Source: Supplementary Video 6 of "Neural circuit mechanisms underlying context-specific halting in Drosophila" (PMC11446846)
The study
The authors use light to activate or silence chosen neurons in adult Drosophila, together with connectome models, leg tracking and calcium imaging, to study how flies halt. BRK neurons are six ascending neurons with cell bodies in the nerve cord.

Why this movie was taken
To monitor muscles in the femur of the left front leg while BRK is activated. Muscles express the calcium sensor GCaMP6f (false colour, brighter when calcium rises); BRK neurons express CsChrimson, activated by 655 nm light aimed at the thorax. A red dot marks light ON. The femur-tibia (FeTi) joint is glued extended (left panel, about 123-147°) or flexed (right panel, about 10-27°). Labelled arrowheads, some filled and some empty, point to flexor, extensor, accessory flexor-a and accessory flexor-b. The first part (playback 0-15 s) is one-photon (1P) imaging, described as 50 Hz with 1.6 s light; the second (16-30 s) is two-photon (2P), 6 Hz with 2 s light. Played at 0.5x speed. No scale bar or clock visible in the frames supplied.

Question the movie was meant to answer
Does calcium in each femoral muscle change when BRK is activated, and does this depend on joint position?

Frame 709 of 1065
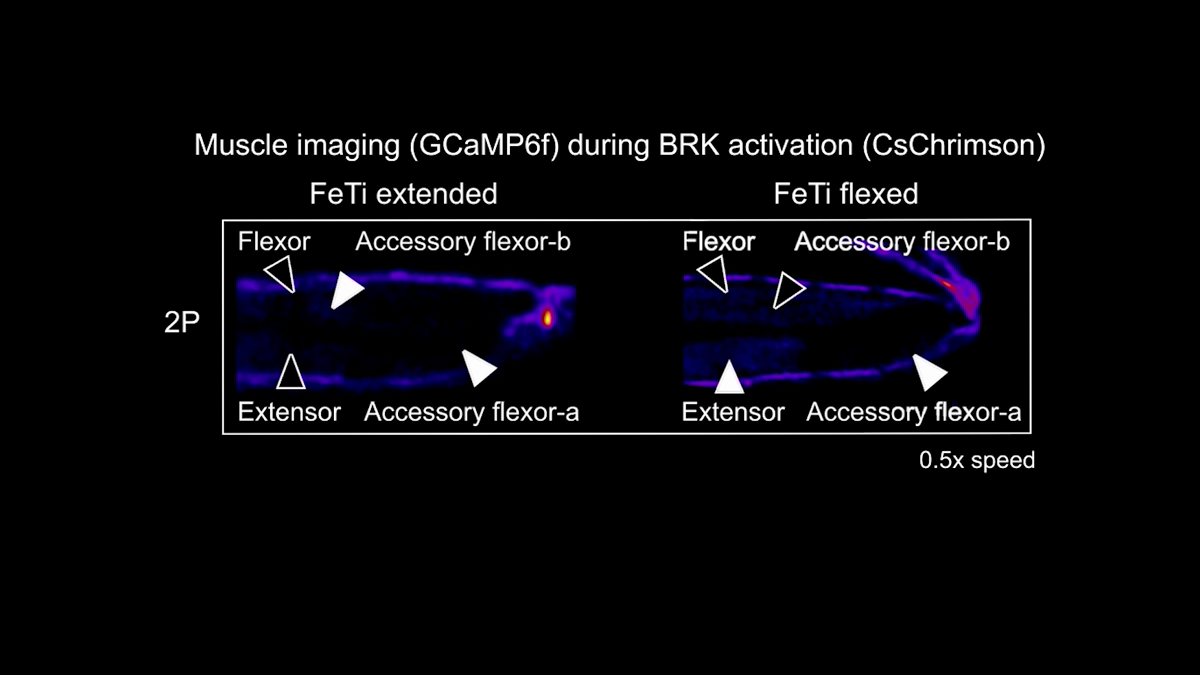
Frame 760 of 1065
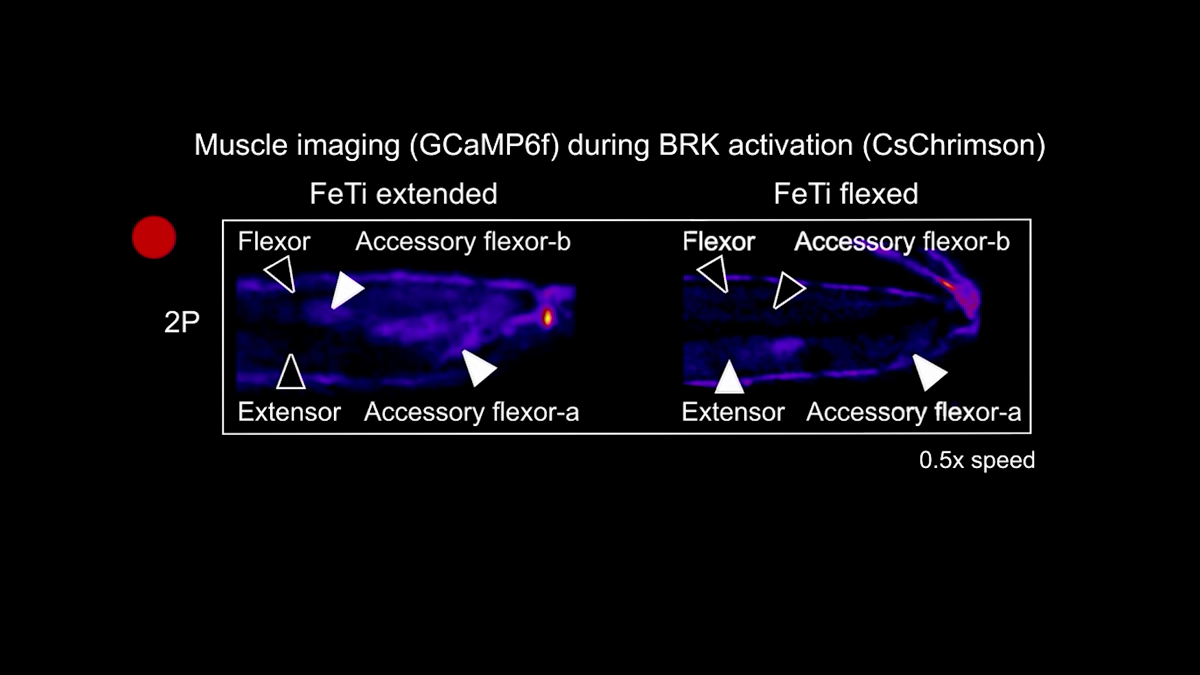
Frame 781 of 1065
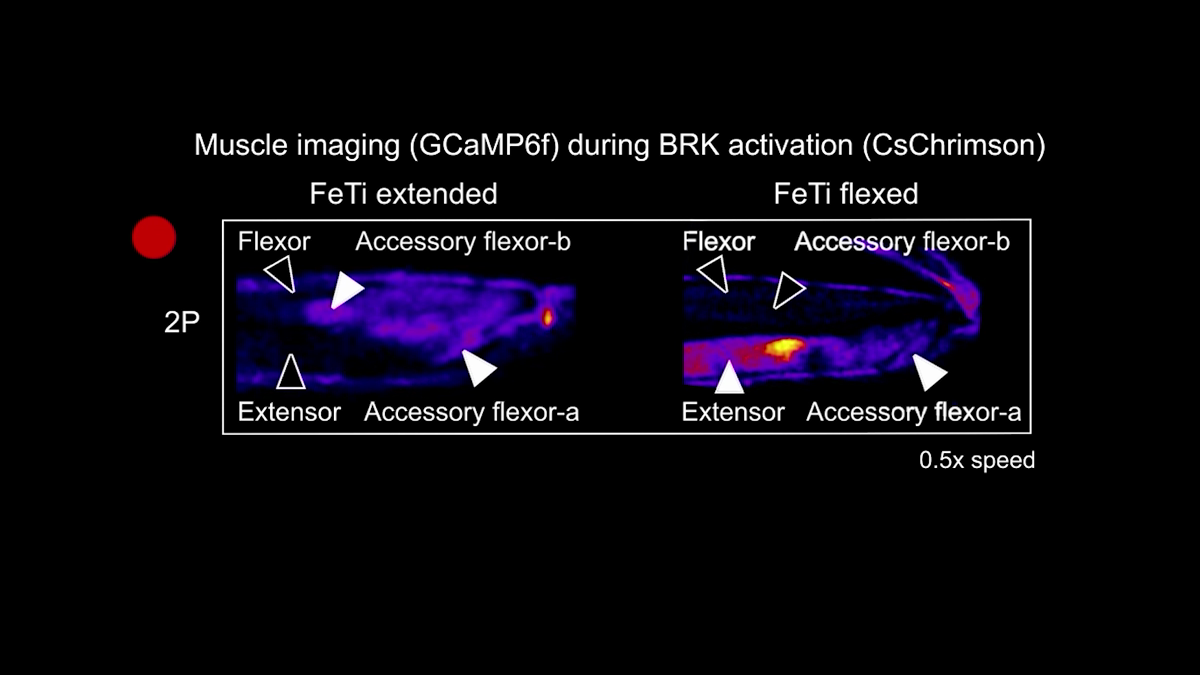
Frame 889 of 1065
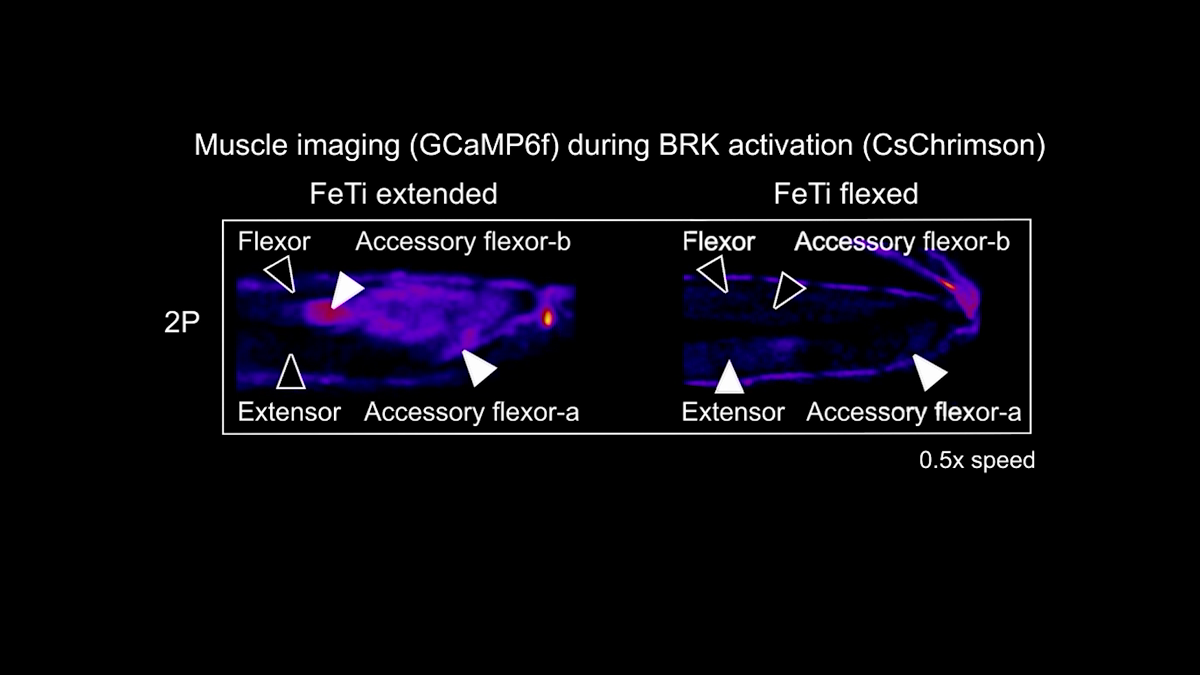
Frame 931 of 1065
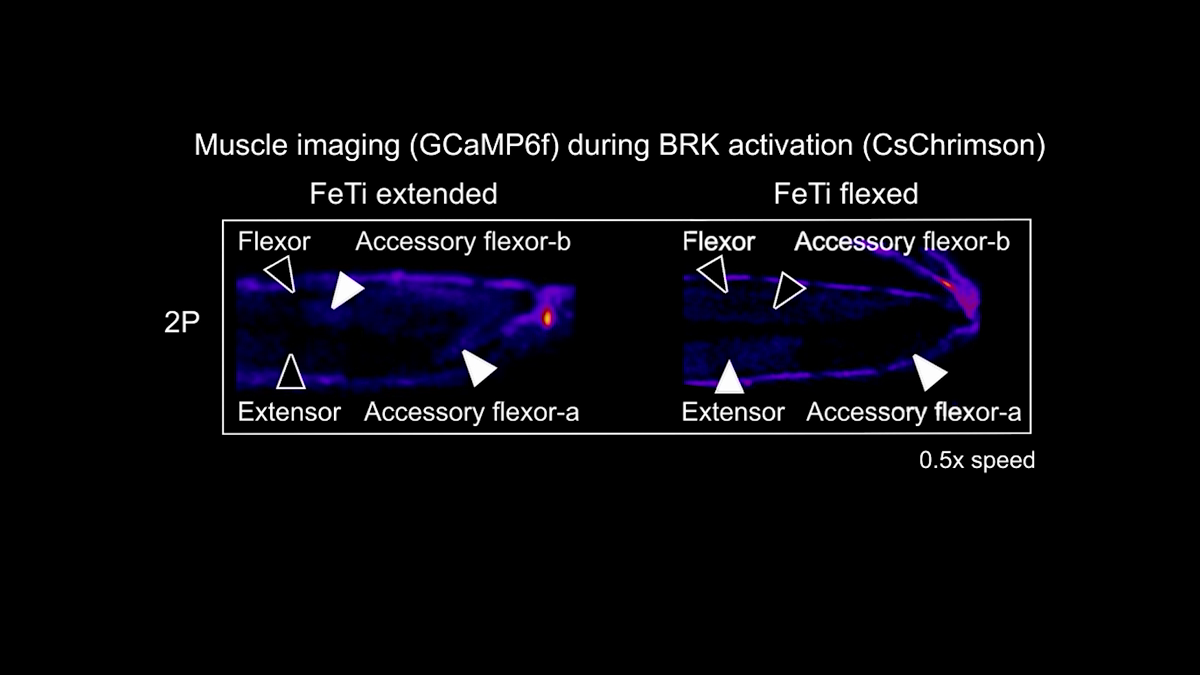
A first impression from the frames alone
The extensor appears to split into a waning, pulsing part and a sustained distal focus under constant BRK drive. Seen: at 781 the whole visible extensor territory is strongly up. By 817 and 848 the broad proximal part has fallen a lot, while the distal focus stays near the top of the display and is still clearly bright at 878. The denser frames behind the notes showed the proximal part halving, recovering and falling again, about 0.3 and 0.45 s of real time apart. Bleaching cannot reverse, and the femur wall does not move. Inference: two extensor motor units may respond differently to one steady command, one tonic (holding) and one phasic or bursting. The slow pulses could also be a faster rhythm, such as residual stepping drive, aliased by 6 Hz sampling. The background treats the extensor as one muscle, so this division is unexplained.

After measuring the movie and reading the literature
Neighbouring fly leg-muscle regions: one holds, one pulses
In a single recording of one fly with its knee glued bent, switching on brake neurons kept a small patch in mid-thigh active until the light went off, while the muscle just nearer the body rose, flickered and faded early; the cause is untested, and a second such fly did not show the flicker.

BRK neurons stop a fly by stiffening its legs. With the knee glued bent, the paper reports that BRK recruits the extensor and accessory flexor-a and plots one trace for each. The first reader saw the extensor divide into a pulsing, fading proximal part and a focus that holds.

Limits first. The pattern is seen in one trial of one fly. It did not repeat in the one other flexed two-photon recording, where focus and adjoining strip rise together without pulses, and the one-photon part of this movie shows the reverse order. The tests that would settle it (all trials, two-photon controls, volumetric imaging, motor-neuron recording) cannot be run from these files.

In this trial the pixels agree with the observation. After undoing the false colour, the proximal part rises, loses 55% in one source frame, recovers, falls, rises a little a third time and is nearly gone before the light ends; the focus holds until light-off. The pulses are 12 to 35 units against a baseline spread of 0.66. Walls are still and the focus is not clipped. The extended leg shows no matching flicker. At frame 878 the light is already off, so brightness there is decay.

The interpretation holds only in part. Different time courses are seen; separate motor units are inferred. The focus follows the strip distal to it and mid accessory-flexor-a tissue (r 0.93; about 0.7 to 0.8 without the rising frame) better than the proximal extensor (0.03-0.12; about 0.25), so the border may lie between muscles. Against two compartments, one component already explains 96.7% of the signal, and the far distal tip partly shares the proximal time course (r 0.70), as fibres sliding through the plane might.

'Constant BRK drive' is unsafe for the pulses. The authors say control flies often reacted to the LED under two-photon, and analysed one-photon data for that reason. Their trial average of what is probably this fly shows the proximal part only as faint speckle, whereas here it equals accessory flexor-a. I infer that the bouts are weak or variable across trials.

Fig. 4n plots the focus without comment; the split in time is not reported. The nearest opened paper, PMC7347388, already shows spatially distinct, differently timed units in the fly femur for flexors; several neurons supply the extensor and slow fibres are known to hold. What is left as new is one trial's holding and pulsing regions during BRK activation: a new case of a known kind.

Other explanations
1. Fibres sliding through a single optical plane as they contract. FOR: single plane; distal tip brightens at onset and offset and correlates 0.70 with the proximal part; texture correlation only 0.5-0.8 and 1-2 px centroid shifts. AGAINST: dips are even over about 60 px, walls are fixed, the adjacent focus is steady. About 25% as the main cause.
2. A single compartment with a graded response along its length. FOR: one component explains 96.7%, transition spans about 36 px. AGAINST: time courses differ in order of peaks and in recovery, not only in scale. About 10%.
3. Source of the proximal bouts is not BRK but the fly's response to visible light, or struggling. This overlaps with the main explanation rather than replacing it. FOR: Methods say control flies often showed light responses under 2P, so 1P data were used for analysis; the trial-averaged Fig. 4n image shows the proximal part as faint speckle, weaker than accessory flexor-a, while in this movie they are equal (26.7 versus 24.3). AGAINST: activity stays within the light. About 45%; untested here because no 2P control movie is supplied.
4. Faster rhythm aliased at 6 Hz. 1P ripples near frames 193 and 215 show no clear matching rhythm. Overlaps with the above; about 15%, not excluded.
5. Bleaching, wall drift, saturation, spliced or blended frames: rejected, under 3%.

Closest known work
Nearest: PMC7347388 (passages opened), Azevedo 2020: femur muscle calcium clusters into spatial units, with slow, intermediate and fast flexor units. Same: spatially separate, differently timed units in the fly femur. Differs: flexors and self-generated movement, dim extensor signals, no BRK, no glued joint. LEFT AS NEW: only that, in one trial, the extensor territory (or its border) shows a holding and a pulsing region during BRK activation.
PMC7595701 (passages opened): MN-I1 and MN-I2 are two of several neurons supplying the tibia levator (extensor); anatomy only.
PMC3823925 (passages opened): model citing stick-insect evidence that slow extensor fibres hold steady state and fast ones do not; no imaging.
PMC6391070 (passages opened): leg motor axon targeting; no extensor activity.
PMC3159599 (abstract only): tonic and phasic neurons of crayfish leg extensor.

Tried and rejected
Saturation, wall drift, bleaching, display blending and shared flicker with the extended leg were tested; none explains the pulses. Pulses in Video 7: not found. Matching rhythm in 1P: not found, though fibres shift and the image is blurred. A third component adds 0.4% and was not interpreted. The 0.93 correlations were checked against a window without the rising frame and fall to about 0.7-0.8. My first searches for the light dot failed through a wrong window and were corrected in a check.

